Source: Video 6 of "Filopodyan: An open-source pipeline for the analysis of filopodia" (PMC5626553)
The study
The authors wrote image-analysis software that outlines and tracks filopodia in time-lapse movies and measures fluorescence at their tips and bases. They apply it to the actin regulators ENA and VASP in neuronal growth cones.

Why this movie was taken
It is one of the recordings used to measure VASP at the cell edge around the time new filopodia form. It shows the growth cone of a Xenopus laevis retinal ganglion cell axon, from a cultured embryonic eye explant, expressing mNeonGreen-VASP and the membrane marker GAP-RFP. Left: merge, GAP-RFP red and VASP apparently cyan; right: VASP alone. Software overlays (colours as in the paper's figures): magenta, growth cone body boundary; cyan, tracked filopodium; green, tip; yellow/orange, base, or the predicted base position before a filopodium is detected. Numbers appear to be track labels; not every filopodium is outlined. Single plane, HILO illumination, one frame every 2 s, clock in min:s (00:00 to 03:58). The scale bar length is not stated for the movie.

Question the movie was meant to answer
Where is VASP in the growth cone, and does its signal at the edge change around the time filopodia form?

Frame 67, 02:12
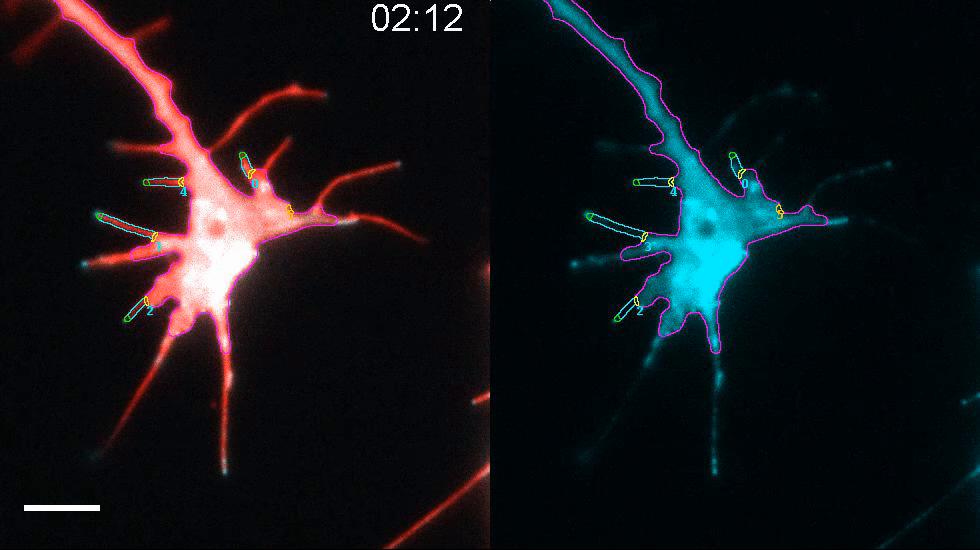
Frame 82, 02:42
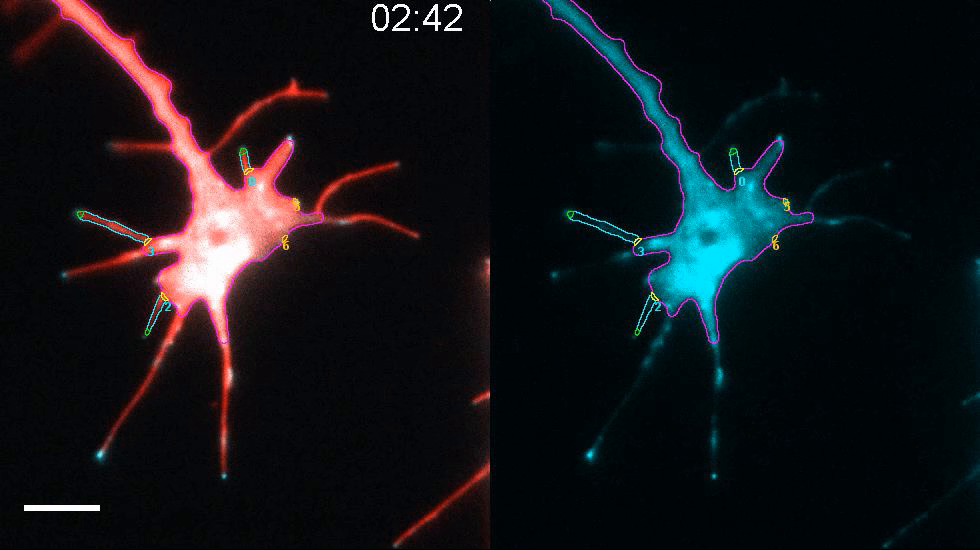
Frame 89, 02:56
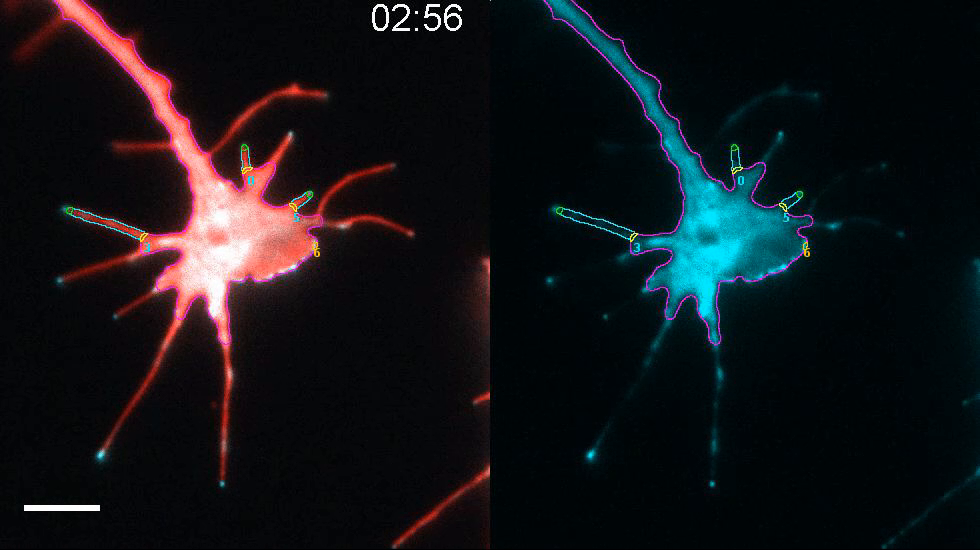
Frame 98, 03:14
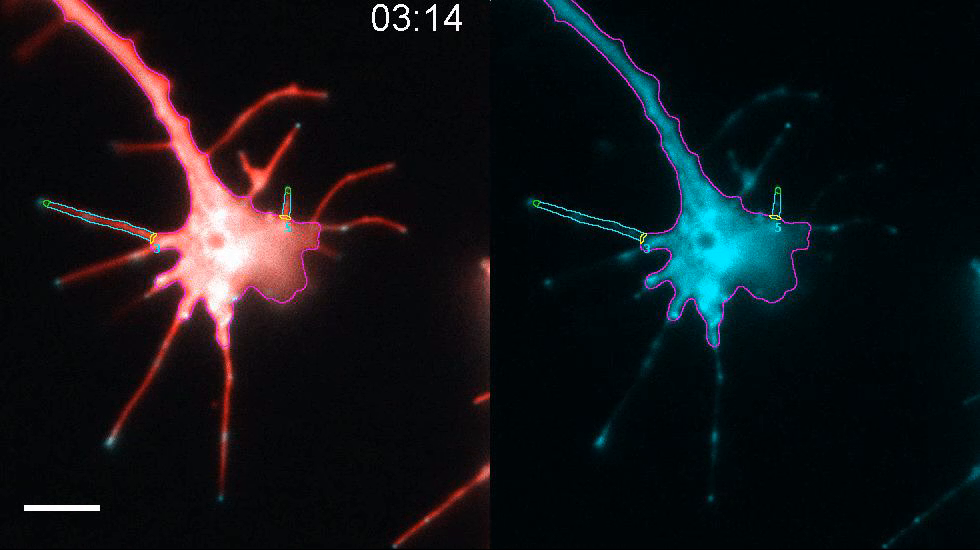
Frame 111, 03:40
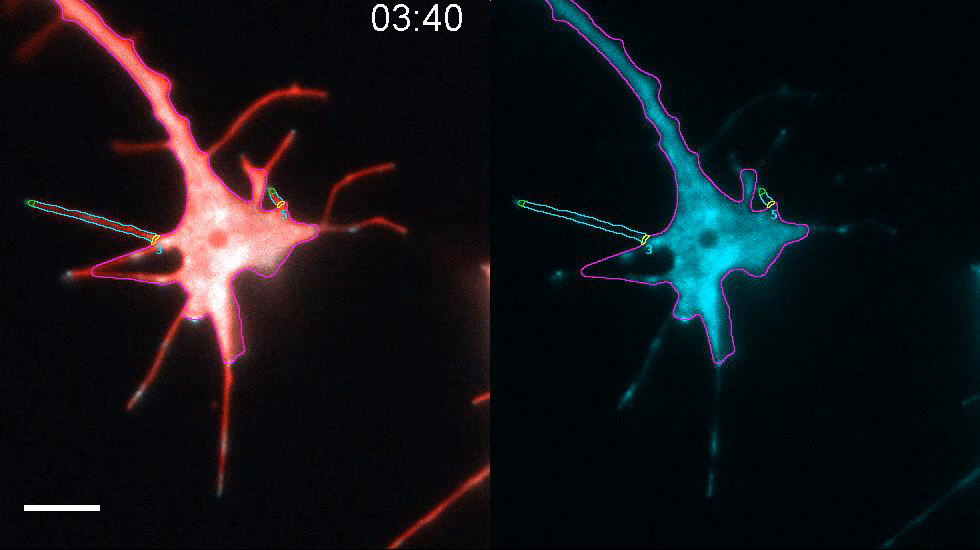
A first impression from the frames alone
VASP-fronted veil sleeves travel along existing filopodia, with different outcomes for the tips. Frames: tongues of veil with VASP foci at their end or rim advance along three filopodia. The flank filopodium was nearly stalled for over a minute. It begins creeping before the tongue, then lengthens much faster as the tongue nears its tip (about 02:02-02:22), and its tip VASP brightens. The leading filopodium's sleeve is instead accompanied by slight slip-back of its own tip. Inference: a sleeve may be a travelling actin assembly zone that uses the bundle as a track and can deliver actin or VASP. The different outcomes suggest that tip state matters.

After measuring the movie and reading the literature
Stalled filopodia often restart as the veil arrives
In 3 of 4 cases seen, when a VASP- or ENA-fronted tongue of growth cone membrane ran along a stalled filopodium to about a micron or less from its tip, the tip started growing several times faster; whether the tongue causes this is untested, and neighbours without one were sometimes growing too.

First, what is missing: cause cannot be tested here, and the test against neighbours came out partly against. A neighbour in Video 6 was extending before and during the flank restart with no sleeve reaching its tip, and the neighbour in Video 10 also gained speed at about the same time (Fig 6E). Shared local growth is therefore a serious rival.

Between the fingers of a growth cone lies a thin veil. In this movie tongues of veil with VASP at the front run outward along existing filopodia. On the flank filopodium the reported event is real. The finger made no net progress for almost two minutes. A tongue then ran along it, its VASP focus coming to about 1.1 µm from the tip. A two-break fit places the acceleration at frame 62, from about 18 to 71 nm/s. Tip VASP rose about 2.5-fold without matching change in spot width or membrane signal. The focus faded short of the tip, so delivery is not seen.

The leading sleeve ended microns short of its tip, which had slipped back mostly beforehand. It does not show a different tip response. The short lateral filopodium was reached closely and did not restart, but left focus.

Two companion movies repeat the event. In Video 10 a VASP-rimmed veil meets the tip before it surges to about 100 nm/s. In Video 8 and Fig 5C an ENA-bright veil front nears the tip before it extends at up to about 86 nm/s. These are the paper's showcase "responding" filopodia, so they are selected examples. In all, 3 of 4 close arrivals were followed by restart. An automatic scan of 17 outlined tracks found only the two companion events, with speed changes of +93 and +24 nm/s; the second is within the random-time range, and picking gap minima favours the result.

Against the reading: flank creep preceded arrival; flank VASP rose once without a veil nearby; its VASP level does not predict later speed; Video 8 also extends at 0-20 s with high ENA and no close veil; in Video 10 part of the VASP spike may be the veil.

Veil advance along filopodia and second bursts of extension are known. The legends and passages read do not mention veil arrival, though VASP-responding filopodia are reported to have bases that invade more. What remains new is the timing, in three of four events. I give 0.4 to a coupling beyond shared growth, and 0.2 to VASP supply by the sleeve.

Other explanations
1. Shared regional protrusion (about 0.45): local signalling drives veil and tips together. For: V6 neighbour 3 extended at 51-102 nm/s at fr 50-70 with no sleeve reaching its tip, starting before the flank tip accelerated. In V10 the adjacent "other" filopodium also picks up speed around 90-110 s in Fig 6E (read by eye); my earlier statement that it did not was wrong. Flank creep began before arrival. Against: sharp flank break at closest approach.
2. Tip Ena/VASP fluctuation alone drives extension, the paper's reading (about 0.3, not exclusive). For: V8 extends at 0-20 s with high ENA and no close veil (Fig 5C-D). Against: the flank VASP rise at fr 7-13 gave no acceleration.
3. Selection: the two companion examples were chosen by the authors for tip surges (about 0.3, adds to any of the above).
4. Focus or height change (0.1): soft tip at fr 57-60; lateral filopodium leaves focus. Against: more than 20 px in-plane travel, constant width, membrane not brighter.
5. Merging or identity artefact (0.05 flank; 0.3 V10): in V10 the veil merges with the tracked tip, so its VASP spike may be veil signal.
6. Mechanical or adhesion coupling: not testable here.

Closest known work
PMC4167701 (opened, passages), Hu 2014, nearest for the motion: lamellipodium advances along a filopodium shaft towards its adhesion after the tip attached, in fibroblasts. Differs: adhesion growth, not tip restart or VASP.
PMC2639383 (opened, passages), Johnston 2008: Arp2/3 puncta move both ways in filopodia, proposed as lamellipodial regions that affect filopodial movement. Differs: no Ena/VASP veil front timed to tip speed.
PMC5651867 (opened, passages), He 2017: Arp2/3 and integrin gather at the tip, then a second extension starts; it also mentions lamellipodia advancing along filopodia. Differs: overexpressed myosin X, direction change, no veil arrival.
PMC5626553 (opened, passages): source; pictures the events, does not describe arrival.
PMC5741660 (abstract only): neurite actin waves do not boost outgrowth.
Mongiu 2007 on growth cone veils: cited in PMC4167701, not opened.
Left as new: only the timing of tip restart to arrival of an Ena/VASP-fronted veil, in 3 of 4 events.

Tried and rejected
Cross-correlation on the flank: gap to tip speed -0.91 at 8 s lag, not used as evidence because gap contains tip position and the series are smoothed and trending; front speed to tip speed only +0.49 at 20 s lag, and tip VASP to tip speed at most about 0.2 at lags of zero or less, turning negative (to -0.70) for later tip speed, so tip VASP level does not predict later flank speed. Leading-tip tracker jumped to a shaft focus after about fr 109; membrane edge used instead. "Tip state explains different outcomes" dropped: the leading sleeve stayed microns from its tip. Stage drift rejected (2 px against more than 20). Automatic scan did not include the flank filopodium, which is not outlined.

